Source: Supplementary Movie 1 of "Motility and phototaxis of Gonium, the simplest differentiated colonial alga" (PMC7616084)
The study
The authors combine cell tracking, flow measurements, high-speed imaging of flagella, theory and computation to study how the small green alga Gonium pectorale swims and steers relative to light. A 16-cell colony is a flat plate of two concentric squares, 4 central and 12 peripheral cells, held together by extracellular matrix. Each cell has two flagella, 30–40 µm long, and all flagella point out on the same side.

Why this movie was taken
It is part of the basic description of colony locomotion, before any light-steering experiment. It shows one colony in a single greyscale view, with no fluorescent marker; no genotype or treatment is given. Free-swimming colonies were filmed in a sealed glass chamber on an inverted microscope with a high-speed camera, using red light that does not trigger phototaxis; that this clip used the same setup is likely but not stated. Scale bar 40 µm. There is no printed clock and the frame interval is not stated; many frames appear to be duplicates.

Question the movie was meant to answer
How does a freely swimming colony move, and does its body orientation change as it travels?

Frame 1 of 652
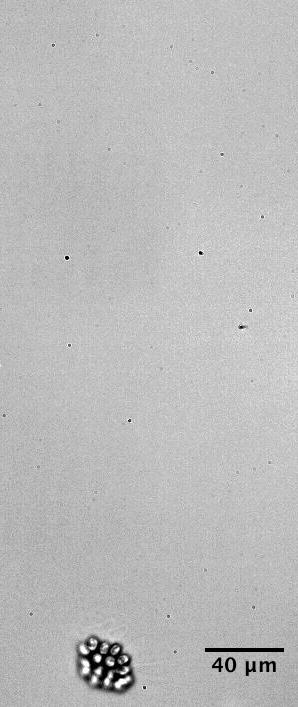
The organism is a *Gonium pectorale* colony, a flat plate of Chlamydomonas-like cells held together by extracellular matrix, with no cytoplasm shared between them as far as is known. In a 16-cell colony, four central cells sit inside a ring of twelve, and every cell carries two flagella pointing out of the same face. From other work, the central pairs beat in opposed, breaststroke-like fashion and mainly pull the plate forward, flagella first. The peripheral pairs beat nearly in parallel and slightly tilted, so they add thrust and also spin the colony about its axis. With no nervous system and no known central pacemaker, swimming is the sum of these separate beats at low Reynolds number, where motion stops almost at once if the flagella stop. The movie asks how that sum moves a free colony, and whether its axis changes direction on the way.

Here the colony is intact and roughly 28 µm across. More than a dozen refractile cell bodies are resolved, so the plate is seen partly tilted rather than edge-on. Faint flagella extend from the side facing the open water, which suggests it will travel that way. A single frame cannot show beating, speed or rotation.

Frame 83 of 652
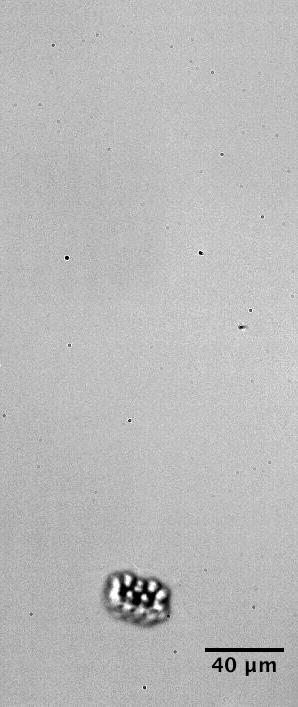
The colony is swimming flagella-first, as the first frame suggested, and it spins about its own axis as it goes. It has advanced about 37 µm, a little over one body length, at a fairly steady pace while the surrounding specks stay put. Leading-edge cells file steadily toward one flank while trailing cells file the other way at the same rate, about 0.3 µm per frame. For a ring this size that is roughly a third of a turn. Matrix-linked cells would move like this if the whole plate turned, and from other work the peripheral flagella, which beat mainly within the plane of the plate, supply such a torque (PMC7616094). Flagella are intermittently visible ahead and to the sides, but single beats are not resolved.

The plate also changes attitude as it travels. Its leading cells were first sharp and crowded; midway the plate opened to show most of its cells separately, and now it has blurred, with its trailing rim smeared. Tilting of the whole plate probably explains the opening, though movement through the focal plane accounts for some of the blur. The path bends by about 15° one way and then back, consistent with the start of a wobble.

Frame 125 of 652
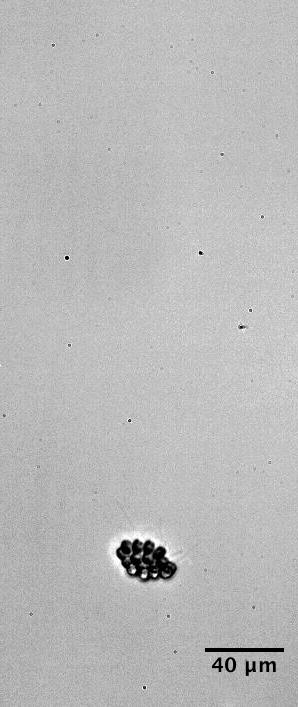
The colony keeps swimming flagella-first and spinning the same way, covering about 21 µm more at roughly the same average pace per frame. Front cells shift about 16 µm toward the same flank while trailing cells shift about 13 µm the other way, roughly 60° of turn. Its path has swung some 15-20° from the course of the first interval. Flagella reach ahead of the leading cells and out to both sides, consistent with combined central and peripheral beating, although individual strokes still cannot be followed.

The plate is also moving in depth. Its leading cells sharpen first, followed by the rows behind, and the cells turn from bright-centred blurs into crisp dark bodies. This suggests a tilted plate crossing the focal plane. Some true reorientation is likely as well: the colony's outline along the direction of travel shortens from about 27 to 22 µm, more than its width does, with the cells now crowded into about three rows. That fits a plate turning more edge-on, though loss of blur adds to the shrinkage. Neighbouring cells stay together, as expected for matrix-linked cells.

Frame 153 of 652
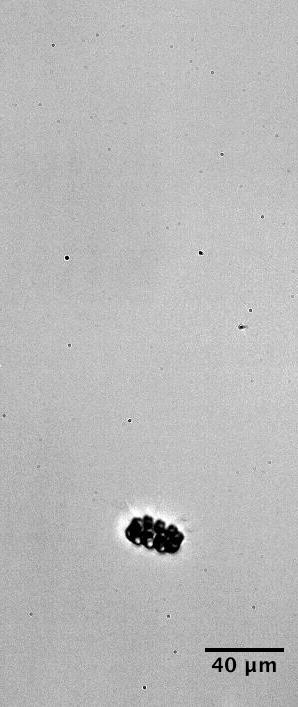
The colony is turning more edge-on while it swims at an unchanged average pace, about 14 µm further in this interval. Its three visible rows overlap into about two, and the plate's apparent thickness falls from roughly 21 to 17 µm while its length stays a little over 30 µm. Because the cells stay mostly crisp, depth alone cannot explain this, so it is stronger evidence than before for real tilting of the whole plate, probably from a changing balance of thrust around the peripheral ring.

The plate slants about 20° and the colony travels at a similar angle, nearly perpendicular to its face. Its sideways drift therefore probably reflects where the flagellated face points rather than a current, since the nearby specks hold still. Flagella fan out ahead and to both sides.

Spin continues through the tilt. Front cells shift about 8 µm toward the same flank and trailing cells about as far the other way, roughly 40° of turn, and a trailing corner cell that stuck out is carried into line as the square plate comes round to side-on.

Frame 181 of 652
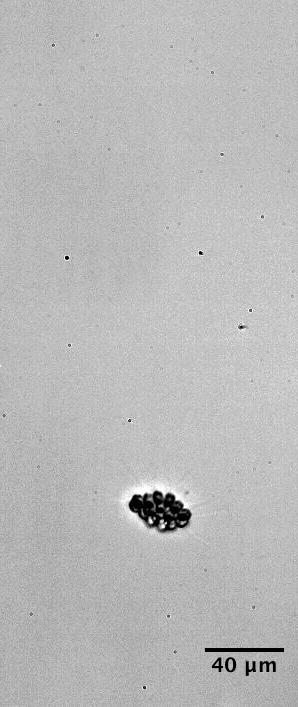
The colony's edge-on turn has ended and the plate is opening again, so its axis is swinging back and forth or around rather than tilting steadily one way. Around the first third of this interval the two rows merge into a compact band. The plate then widens by a few micrometres, and an arc of leading cells, a middle row and bright-spotted trailing cells separate. Cell edges stay fairly crisp, so defocus alone is a poor explanation. The same face is probably reappearing: front cells file toward the same flank before and after, whereas showing the other face should reverse that drift if the spin itself does not reverse.

Spin goes on meanwhile, roughly 40°, with front cells shifting about 8 µm one way and trailing cells about as far the other. The ends of the outline change from blunt to tapered, with a single cell now protruding at one end and the length reaching about 33 µm, as a square plate bringing a corner into profile should look.

Forward swimming continues, about 13-14 µm at the same pace. Flagella show best beside the end cells, probably belonging to the peripheral ring.

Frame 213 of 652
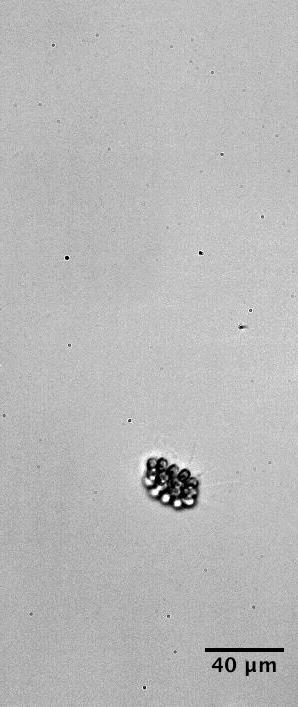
The colony is swinging its axis as it swims, and its path leans the same way. The plate's slant steepens from about 18° to 33°, with one end moving ahead of the other, while the colony advances about 14 µm at much the same average pace and its path turns by roughly 15°. That brings the heading back close to the course it held in its first 80 or so frames, so it is a swing out and back so far. It supports the earlier idea that heading follows the flagellated face. The peripheral flagella on the advancing side are probably producing more effective thrust, but their beats cannot be compared here.

The plate also keeps opening slightly, until most cells separate. Leading cells stay dark while trailing cells become bright-centred, as expected if the two edges lie at different depths.

The colony keeps spinning the same way, roughly 35-45° here. The front row keeps its order but moves about 7 µm toward one flank as the trailing row moves as far the other way, and the single protruding end cell gives way to a blunter end with two cells abreast. Flagella splay ahead and beside the plate.

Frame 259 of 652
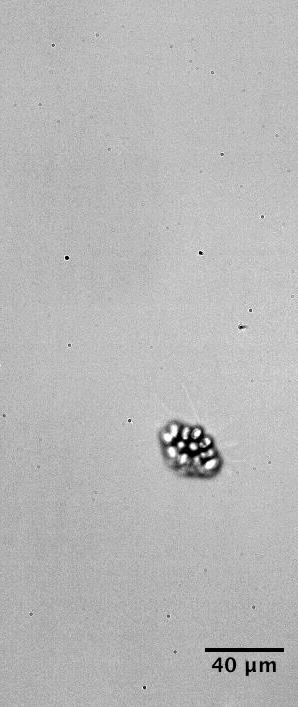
The colony opens toward a face view as it swims, exposing about four rows of cells, and this open view lets its spin be followed well. The leading-edge cells keep their order but swing clockwise toward one flank, while cells from the opposite flank move up to the front and trailing cells pass the other way, a turn of very roughly 60°. Changing tilt cannot shift the two edges in opposite senses by similar amounts, so the tilted peripheral flagella are probably turning the whole matrix-linked plate.

The opening peaks in the second half of the interval, then the plate narrows slightly, consistent with another swing of a wobbling axis. The trailing rim smears while cells toward the front stay distinct, so that edge probably lies at a different depth; blur exaggerates the widening.

The colony advances about 19 µm at a slightly lower projected pace, probably because more of its motion points into depth. Its heading is within a few degrees of the course it held in the first 80 or so frames. Long flagella reach ahead and beside it, but their strokes remain unresolved.

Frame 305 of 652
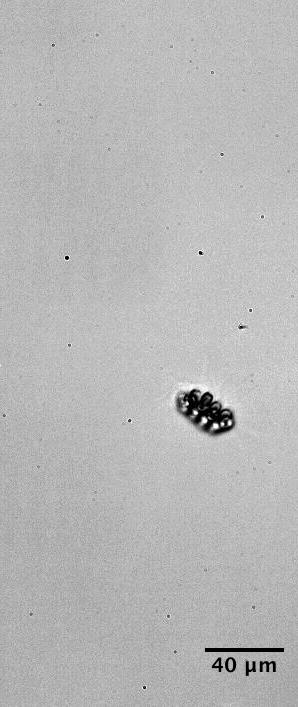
The colony is swinging back toward edge-on, reversing the opening just seen, so its axis tilts repeatedly while it swims. The plate narrows from about 26 to 20 µm while its length stays near 33 µm. Most of this happens mid-interval, as the inner cells slide behind the front row and four rows overlap into two or three. Sharpening cell edges suggest the plate is also nearing focus, and lost blur accounts for part of the narrowing. Having been edge-on, then open, then nearly edge-on again, the colony behaves as expected for a wobbling axis, probably from uneven peripheral thrust.

Spin does not stop during the swing. Front cells keep their order while they shift about 15 µm toward the same flank, and trailing cells move about as far the other way, roughly 65° of turn.

The colony advances about 22 µm, speeding up in projection through the interval from about 0.4 to over 0.5 µm per frame, as expected in part when an axis pointing into depth swings back toward the plane of view. Its path is still roughly perpendicular to its slanted plate. Front cells now appear as forward-pointing ovals, with long flagella curving ahead and others at the flank, so propulsion continues without a visible pause.

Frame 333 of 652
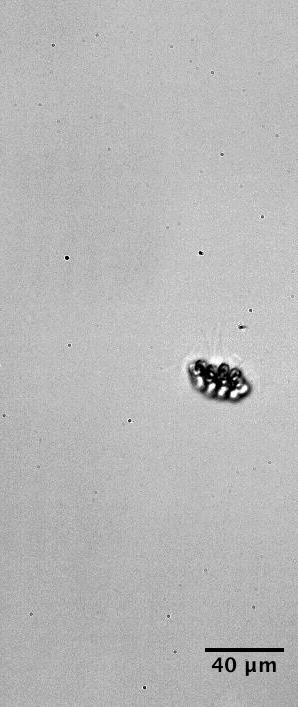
The colony keeps spinning about its axis while swimming. A distinctive pair of forward-pointing cells near one end of the front row moves steadily along it, past the middle and toward the opposite flank, by about 8-10 µm, while trailing cells shift as far the other way. Behind the pair, a blurred, bright end cell becomes a dark, distinct front cell. The plate's thickness barely changes, so tilt alone explains this poorly; a partial turn of very roughly 40° fits. The sense is the same as in every earlier interval. The tilted peripheral flagella are the likely source of torque.

The axis also swings: the plate's slant eases from about 30° to 20° as the lagging end catches up, and the path begins to bend the same way. The colony advances about 16-17 µm, about a fifth faster per frame than in the last interval, perhaps because less of its motion is in depth, although stronger beating is possible. Flagella splay from both flanks and extend ahead of the front cells throughout.

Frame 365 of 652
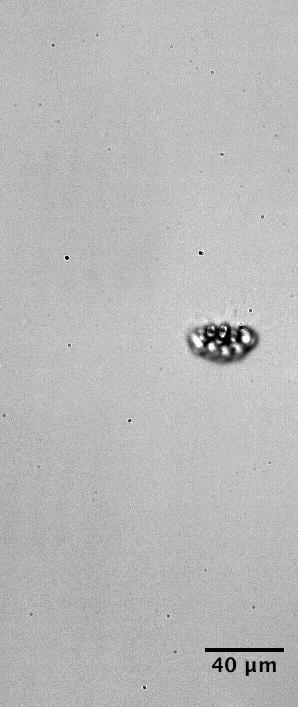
The colony keeps spinning about its axis, turning the same way as in the last interval. Two forward-pointing front cells, which began near one end, move together by about 10 µm to the middle of the row. A blurred, bright cell follows them at the end they left, while distinct cells at the opposite end brighten and blur as they probably turn out of focus. The shift suggests nearly another 50° of turn. The outline also lengthens slightly as its blunt ends become pointed, as expected when a square plate brings its corners into profile, though blur adds some length.

The axis swings too: the slant falls from about 20° to nearly zero, and the path turns by more than 20° with it, the fastest change of heading so far and away from the course of the first intervals. Slight opening of the plate suggests some tilt in depth. It advances about 19 µm at the recent, slightly faster pace, with flagella splayed ahead and from both flanks. Spin and swinging together fit a wobbling, helical swimmer, but a complete cycle is not yet shown.

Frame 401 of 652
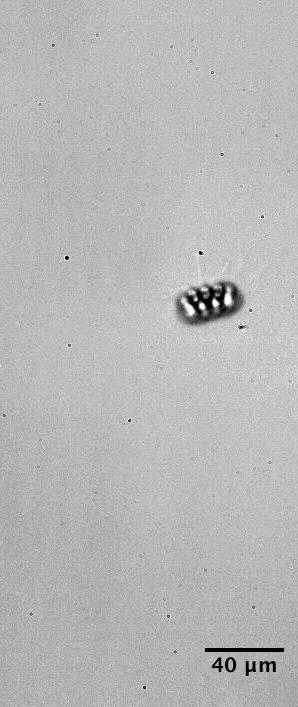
The colony keeps spinning the same way. The pair of forward-pointing front cells drifts by about 10 µm from the middle of the row toward the opposite end, and other cells fill in behind. That suggests roughly another 50°, or about two-fifths of a turn since frame 305, though neighbouring cells look too alike to be certain of identities. The outline supports it: the tapered ends become blunt and the plate ends as two neat rows of about four cells, as expected when a square swings from corner-on to side-on.

The axis tilts as well. The slant passes through zero to about 15° in the opposite sense, and the path, again roughly perpendicular to the plate, now lies some 45° from the course of the first intervals. Trailing cells smear midway, then separate into a distinct row, so tilt or depth also changes. Advance is about 21 µm at the recent pace, with long flagella ahead and at one flank. Steady spin with a swinging heading strengthens the helical-swimming reading, probably driven by slightly uneven peripheral thrust.

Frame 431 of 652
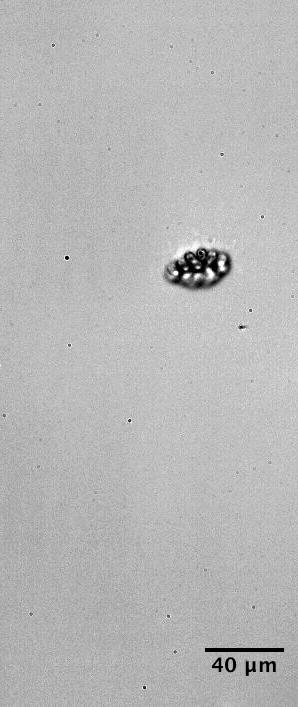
The colony keeps spinning in the same direction while it swims. Front-row cells again shift by about 10 µm toward the advancing flank, trailing cells as far the other way, and a new cell joins the row from the trailing end, roughly 40-45° of turn. The change in outline supports this: the blunt block with two rows of about four cells tapers at its trailing end, and its front becomes domed, as expected when a square plate turns from side-on toward corner-on. The rate is close to that of the last intervals, so torque from the peripheral flagella is probably steady.

Late in the interval the leading cells sharpen into dark-rimmed spheres and the cells behind them separate, so the front edge is probably entering focus while the plate tilts slightly open.

The axis itself swings little. The slant stays near 15°, and the path keeps almost the same heading as at the end of the last interval. The colony advances about 18 µm at the recent pace, with flagella fanning ahead and beside it.

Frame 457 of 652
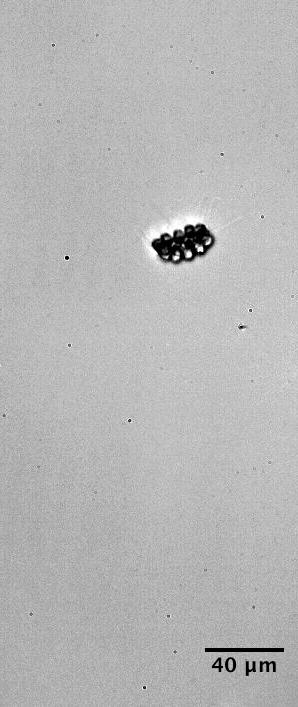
The colony keeps spinning in the same direction as it swims. A sharp front cell near the middle of the row moves about 7-8 µm toward the advancing flank, while cells from the trailing end come forward to complete a dark front row, suggesting very roughly another 35° of turn. The domed, tapered outline becomes a blunt block with rows of about four cells by just after this interval's end, much as near frame 401. A square plate looks the same after each quarter turn, so this repeat after about 60 frames implies a spin of about 1.5° per frame, probably from persistent torque of the tilted peripheral flagella.

The path swings on by about 10° in the same sense as before, although the plate's slant stays near 16-18°, so path and plate are now less exactly perpendicular. Uneven peripheral thrust remains the likely cause of the turn.

The trailing cells change from a smear into distinct bodies, so more of the plate has come into focus; the slight thinning is therefore only partly tilt. The colony advances about 15 µm at the recent pace, with flagella fanned ahead and at both flanks.

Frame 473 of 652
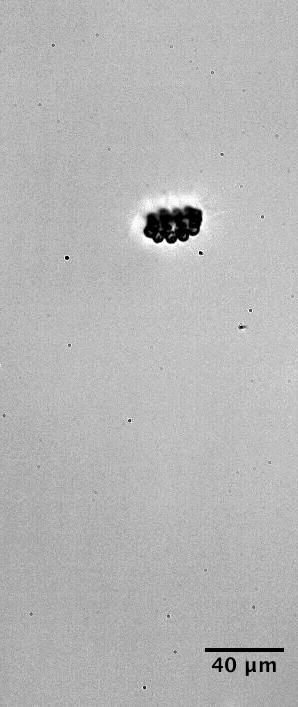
The colony goes on spinning in the same direction, and both edges of the plate show it clearly. The front row's cells shift step by step, by about 5 µm, toward the advancing flank, while the trailing row shifts a similar distance the opposite way. Both rows keep their order. A rigid, slightly tilted plate turning about its axis would do this, roughly 25°. This fits steady torque from the tilted peripheral flagella.

The plate's slant eases only slightly, from about 16° to 12°, while the heading does not change. Path and plate therefore depart from a right angle by some 15-20°, so thrust need not lie exactly along the plate's axis, or part of the tilt is in depth.

The leading cells blur while the bright-centred trailing cells become dark spheres, so the edges have changed depth relative to focus; this probably also hides most flagella. Swimming itself continues, about 10 µm at a slightly faster pace.

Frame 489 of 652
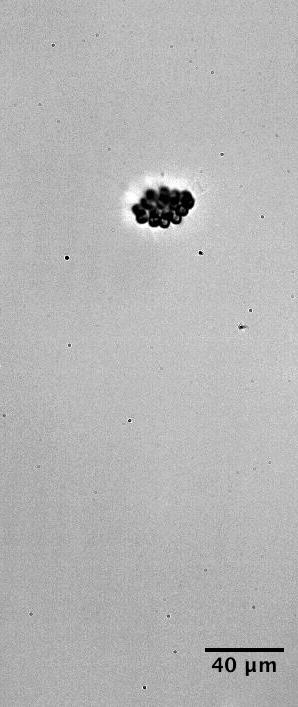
The colony keeps spinning in the same direction while its plate tilts further open. The front cells shift by about 5 µm toward one flank and the trailing cells by a similar distance the other way, with both rows keeping their order. A cell joins the trailing row from the flank, and the outline lengthens slightly as its blunt ends become pointed. That fits roughly another 20-25° of turn, carrying the square plate from side-on toward corner-on under continued torque from the tilted peripheral flagella.

The plate's apparent thickness grows from about 19 to 22 µm and inner cells become visible between the rows. Because the cells grow more distinct, true tilt explains this better than blur.

The heading holds steady, and the apparent slant, near 11°, still falls short of it by nearly 20°; tilt in depth is one possible reason. The colony advances about 11 µm at its fastest average pace so far, with only faint flagella visible beside its front.

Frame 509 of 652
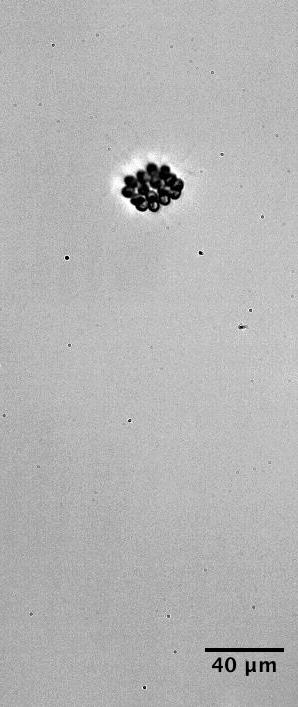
The colony is tilting further toward a face view while it keeps spinning the same way. The plate's apparent thickness grows from about 22 to 26 µm, but its length stays near 32 µm. Inner cells now show with gaps between them and the peripheral ring, so most of the colony can be seen. Trailing cells stay crisp and front cells softer, placing the two edges at different depths, as a tilted plate requires.

The spin is now easier to follow. One front cell moves about 7 µm along the leading edge to become the foremost, while a bright-centred trailing cell moves about as far the opposite way. This suggests roughly another 30°, so the colony has made about four-fifths of a turn since frame 305.

The colony advances about 11 µm on an unchanged heading, some 55° from the course of its first intervals, and about 15% slower in projection because its axis probably points more into depth. Flagella remain visible ahead and at one flank, so the peripheral ring probably still supplies torque alongside thrust.

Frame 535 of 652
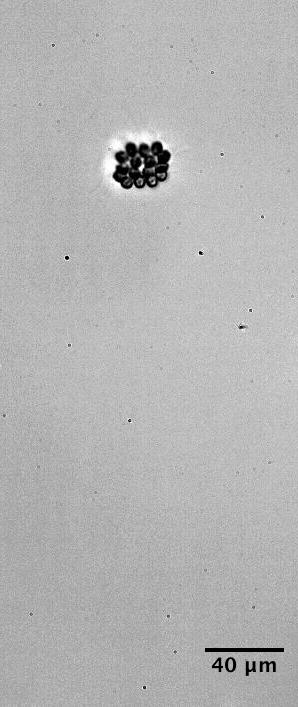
The colony keeps spinning the same way, while its opening toward a face view peaks early and then holds. Three front cells keep their order as they shift about 9 µm toward one flank, and a bright-centred trailing cell moves a similar distance the other way. With thickness changing little, staying near 25 µm, tilt cannot explain this, and roughly 40° of turn does. Midway the pointed outline becomes a blunt block with nearly level rows, as a square plate returning to side-on should.

This open view shows the colony's layout: about a dozen peripheral cells, the likely source of torque, enclose what look like four central cells around a small gap.

The colony advances about 12-13 µm on an unchanged heading. That is about 15% slower per frame, close to the pace during its earlier opening, so part of its motion probably points into depth again, although weaker beating cannot be excluded. Faint flagella still splay at its flanks.

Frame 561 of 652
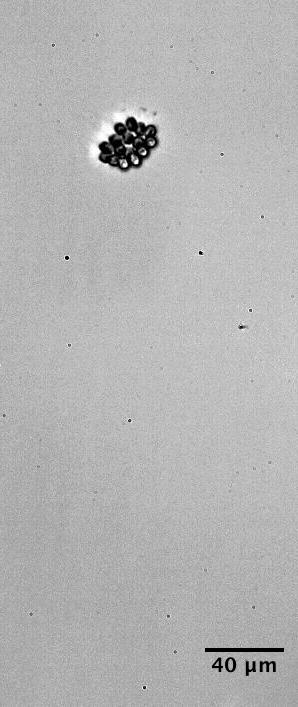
The colony keeps spinning the same way, and its axis swings as well. Front cells keep their order as they shift about 9 µm toward one flank, with one becoming foremost, while bright-centred trailing cells move a similar distance the opposite way. This fits another 40° or so, so the colony has now turned roughly once since frame 305. The plate's slant meanwhile rises from about 19° to 25°, in the opposite sense to the spin, so a change in slant cannot have produced these shifts. The blunt block passes through a tapered diamond as the corners come into profile.

The slant again comes closer to the path, which turns a few degrees the same way, as expected if the flagellated face sets the heading. The plate stays open, with its inner cells visible. The colony advances about 12 µm, about as fast as in the last interval. Long flagella intermittently reach ahead of the front cells, so thrust and torque probably both continue, with uneven peripheral beating a likely cause of the swing.

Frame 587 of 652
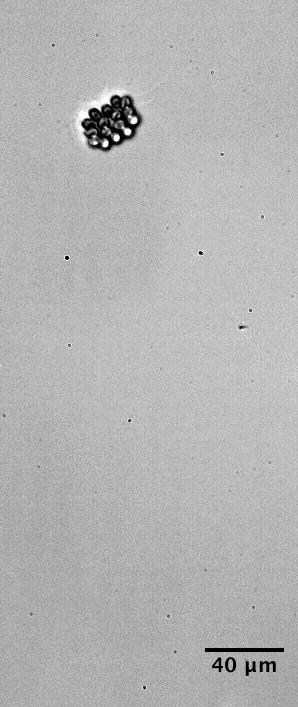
The colony keeps spinning in the same direction while its heading swings further from its first line. Two neighbouring front cells stay together as they shift about 8 µm toward the advancing flank, while bright-centred trailing cells move about 7 µm the opposite way. The shift is gradual and fits about another 40°. The outline agrees, as the tapered diamond becomes a blunt block with clear rows, about 60 frames after the last such block.

The plate's slant rises from about 25° to 32°, again against the sense of the spin, and the path turns with it, now some 65° from the course of the first intervals. This is probably real tilt, not just corners in profile, with uneven peripheral thrust the likely cause.

The plate stays about as open, near 24 µm thick; the gap among its inner cells disappears as their focus changes. It advances about 13 µm at a similar or slightly faster pace, with long flagella intermittently visible beside the advancing end.

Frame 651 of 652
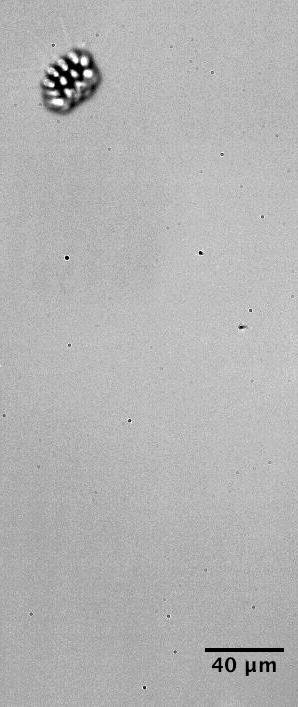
The colony keeps spinning the same way while its axis swings further, so its heading never settles in this clip. Front cells move toward the advancing flank and trailing cells pass the opposite way, both by about 23 µm, roughly 100° more. That makes nearly one and a half turns since frame 305 and about two and a half to two and three-quarters in the whole clip, although no single cell has been followed all the way round.

The plate's slant steepens from about 32° to 45° or more, and the path leans with it, again nearly perpendicular to the plate and more than 70° from the course of the first intervals. The colony advances about 30 µm, its projected pace falling a little toward the end, with long flagella still reaching ahead.

Trailing cells smear first, then front cells become bright-centred, so the tilted colony is probably leaving the focal plane. Together, persistent spin, repeated tilting and a heading tied to the flagellated face support wobbling, probably helical swimming driven by uneven peripheral thrust, although a complete helix is not shown.

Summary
*Gonium* is a matrix-linked plate whose separately beating flagella sum to one thrust and one torque. From other work, the central pairs mainly pull, while the peripheral pairs, beating mostly within the plane of the plate, spin it and add some thrust (PMC7616094). No strokes were resolved here, so this division of labour is inferred.

The frame interval is unknown, so times are frame numbers. The colony swam flagella-first throughout, without a visible pause, along about 330 µm of projected path. It also spun throughout: front cells filed toward one flank and trailing cells toward the other, each at about 0.3 µm per frame, always in the same sense. That is about 1.4–1.5° per frame, one turn in roughly 240–260 frames, or about two and a half to two and three-quarters turns in the clip. The plate was most edge-on near frame 163, open by 253–259, narrow again from about 295 to 475, and open from about 500 to the end. The heading wavered by about 25° up to frame 225, then swung about 80° to the other side by 651, fastest between 330 and 390. The plate's slant usually turned with it. Uneven peripheral thrust is the likely cause.

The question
Answered in outline. The colony advances flagella-first, roughly perpendicular to its plate, though the two differed by up to nearly 20° around 457–535. Its body orientation changes in two ways. It spins steadily about its axis, shown by the opposite shifts of front and trailing cells in every interval and, from frame 401, by the square outline returning to side-on about every 60 frames (near 401, 461, 521, 579 and 637). The axis itself also tilts and swings: frames 213, 401 and 651 show the slant reversing and then steepening the other way, with the path following, and frames 125–181 and 489–535 show tilting edge-on and open, which blur alone cannot explain.

Because the front cells never reversed their drift, the same face probably stayed in view, so the plate approached edge-on but did not flip through it. No single cell was followed all the way round. The path fits a wobbling, helical swimmer, yet a complete helix and its depth are not shown. Other colonies in the paper's tracking movie follow wavy, curved or even looping tracks, so a bending path is not peculiar to this one.

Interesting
1. Wobble and spin may share a period, with a slow turn on top. The plate was most open near frames 60, 255 and 510 onward, spacings close to one turn, as a fixed thrust imbalance would predict. Yet the heading then swung one way for about one and three-quarter turns without returning. The imbalance may drift, or a wall may steer the colony. Confidence is low, since fewer than three turns were seen. Three-dimensional tracking of a marked cell over many turns would test it.

2. Projected pace rose from about 0.41 µm per frame near 255 to about 0.66 near 475, then fell to about 0.47 by 540, while spin stayed nearly constant. Tilt explains only part, because the colony was slow when edge-on near 165–181. Thrust or distance from a wall might vary without torque changing as much. Confidence is low to moderate; no repeated frames were found among those examined, so duplicates are an unlikely cause. Original timestamps, depth tracking and high-speed flagellar imaging would separate these.

3. Neighbouring cells kept their order through every tilt, and both edges moved at matching rates, so the matrix probably makes the plate nearly rigid. The corner cell that drew into line (125–153) is explained by spin and gives no sign of flexing. Confidence is moderate. Measuring cell spacing in three dimensions, before and after mild matrix digestion, would test it.

